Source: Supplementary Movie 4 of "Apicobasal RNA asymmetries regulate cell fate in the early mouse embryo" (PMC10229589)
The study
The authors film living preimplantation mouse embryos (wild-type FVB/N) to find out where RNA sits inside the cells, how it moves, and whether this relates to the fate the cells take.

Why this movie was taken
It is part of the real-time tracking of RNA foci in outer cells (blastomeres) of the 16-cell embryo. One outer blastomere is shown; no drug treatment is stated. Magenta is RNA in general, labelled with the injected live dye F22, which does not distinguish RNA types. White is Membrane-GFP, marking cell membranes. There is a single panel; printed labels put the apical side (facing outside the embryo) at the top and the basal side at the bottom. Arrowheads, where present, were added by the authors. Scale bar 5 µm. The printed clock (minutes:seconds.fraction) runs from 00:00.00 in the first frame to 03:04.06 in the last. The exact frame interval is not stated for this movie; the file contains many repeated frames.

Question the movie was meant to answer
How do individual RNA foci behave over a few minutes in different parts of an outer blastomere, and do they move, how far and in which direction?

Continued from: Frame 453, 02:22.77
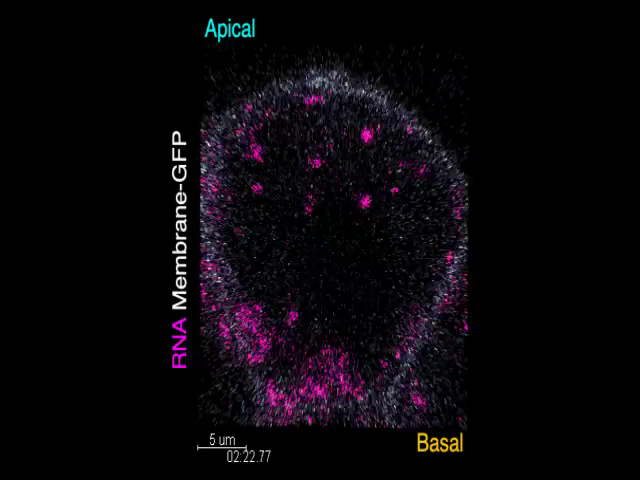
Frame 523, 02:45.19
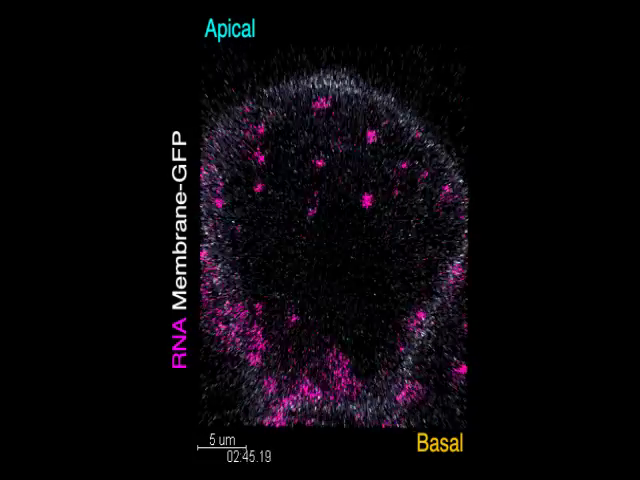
A small RNA focus beside the lateral membrane moves apically in a start-stop way, against any simple apical-to-basal drift. It advances about 1.3 µm from its place at 02:22.77, pauses for a few seconds after the authors mark it at 02:26.31, then speeds up from 02:31. Between then and 02:35.74 it covers about 2.7 µm apically and inward, dimming as it goes, with a last step of about 1 µm/s. The whole path is close to 4 µm in 13 s, while the deepest bright focus stays within 0.2 µm, so cell drift cannot explain it. Runs separated by a pause, ending this fast, fit motor transport better than diffusion along the cell edge. The authors mark it once more at 02:36.92, about 1.5 µm further apical, but RNA there is no brighter than usual. A faint focus instead remains near the 02:35.74 site, so the particle may have stopped there.

The RNA patch that later persists on this membrane already coexists with it, lying more basal, so it is not the particle's resting place. The formerly marked apical focus moves only about 0.5 µm, which supports confinement.

Toward the base, the lateral mass loosens while loose RNA along the opposite basal-lateral edge condenses into a compact focus by 02:41.65, consistent with local repacking.

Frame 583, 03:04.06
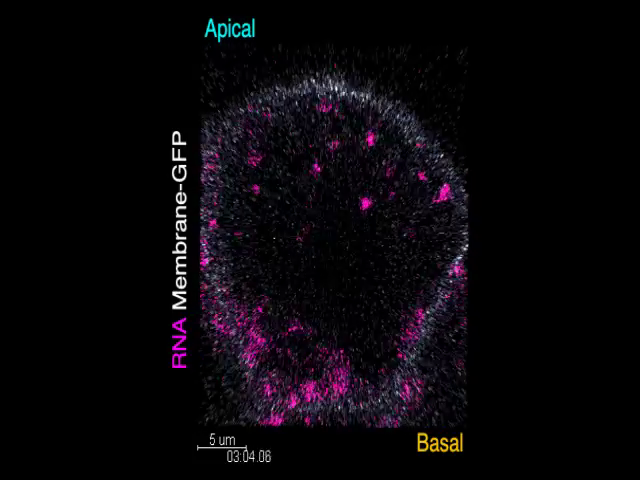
RNA in this blastomere ends the movie as it spent most of it: confined foci apically, local repacking basally, and only occasional movement over longer distances. The deepest bright focus and the once-mobile apical focus shift only about 0.2–0.4 µm over 19 s, still fitting tethering or crowding.

Near the apical-lateral membrane, a faint patch becomes a bright cluster by 02:47.54 and persists. A faint focus just basal to it, where the earlier lateral mover was last seen, is gone a few seconds later and might have joined, but no particle can be followed in, so rapid packing or entry from another depth both fit.

Along the opposite lateral membrane, a bright focus stays put until about 02:55.80, then moves basally in two steps, about 0.8 µm by 02:56.98 and 1 µm more by 02:58.16, and rests there to the end. The old site empties as the new one fills, so this is probably one particle. At roughly 0.75 µm/s for 2.4 s, a short motor-driven hop is likely.

A spot over the presumed nucleus is not the nearby marginal focus moving inward, because both coexist from 02:51.08.

The basal masses keep their territories, while the focus between them stretches. Over three minutes this supports local retention, but does not show how the basal enrichment first formed.

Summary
This polarised outer blastomere holds RNA in two arrangements: separate apical foci, and larger, denser basal masses around an RNA-poor centre, probably the nucleus. Most apical RNA stays confined. The deepest bright focus ends about 0.4 µm from its starting position after three minutes. Against this background, a small focus leaves an apical shoulder cluster at 00:02–00:05, travels at about 1–2 µm/s toward the cell's middle and away from the apical membrane, and is lost by 00:09. A motor on a microtubule is the likeliest carrier, though neither is labelled; in another movie of this study, RNA moves together with a LysoSensor-marked lysosome. Later movements are shorter: a 2 µm apical step beside the lateral membrane (01:20–01:21), a small reversal near the presumed nucleus (01:22–01:26), a 1.6 µm basal excursion by a large apical focus that largely reverses (02:07–02:23), a start-stop apical move of nearly 4 µm along the lateral side (02:23–02:36), and a 1.8 µm basal hop along the opposite side (02:56–02:58). Basal RNA repeatedly loosens, splits and regathers, yet keeps its territories through 03:04. Local retention with occasional transport fits this best, but how the basal enrichment arose was not seen.

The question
The movie answers this partly. RNA foci do move, but unequally. Most apical foci jitter within about 0.5–1 µm, part of which is cell drift. One covers nearly 3 µm with a secure identity, about 8 µm if it is the same particle after meeting another cluster, and perhaps 10 µm with the faint last step (00:02.36–00:08.25); it ends about 6 µm beneath the apical membrane, from about 2.4 µm. Directions are mixed: this inward run, two apical moves beside the lateral membranes, a basal excursion that mostly reverses, and a late basal hop. Basal RNA rearranges over 1–2 µm without visible export, and its pattern changes no faster than the apical one and more slowly than the source shoulder; crowding hides individual particles there. One cell, with particles leaving the imaged depth, cannot establish a general directional bias or full path lengths.

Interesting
1. A large apical RNA focus switches from near-immobility to a short run and returns close to its starting region (02:07–02:23). This could mean a loose tether or opposing motors. The movement is clear, the mechanism uncertain. Test by imaging microtubules and F-actin, then depolymerising each or inhibiting dynein or kinesin.

2. The shoulder cluster releases the fast particle, then fragments, and its signal falls to about a third by the end. All RNA signal falls by about half while Membrane-GFP stays steady, so much of the fading is probably dye bleaching; the shoulder loses more than that. It may be a loose assembly that sheds RNA. I am moderately sure it holds several particles, but less sure that RNA leaves, since depth could explain the extra loss. Test with fast volumetric imaging and photoactivatable RNA.

3. The RNA-poor centre shows no bright nucleoli, although other RNA dyes label them in live HeLa cells (PMC10367048). The imaged depth may miss them, F22 may enter poorly, or the region may not be an interphase nucleus. I am unsure. Test with a DNA marker, a nucleolar marker and RNase controls in fixed embryos.

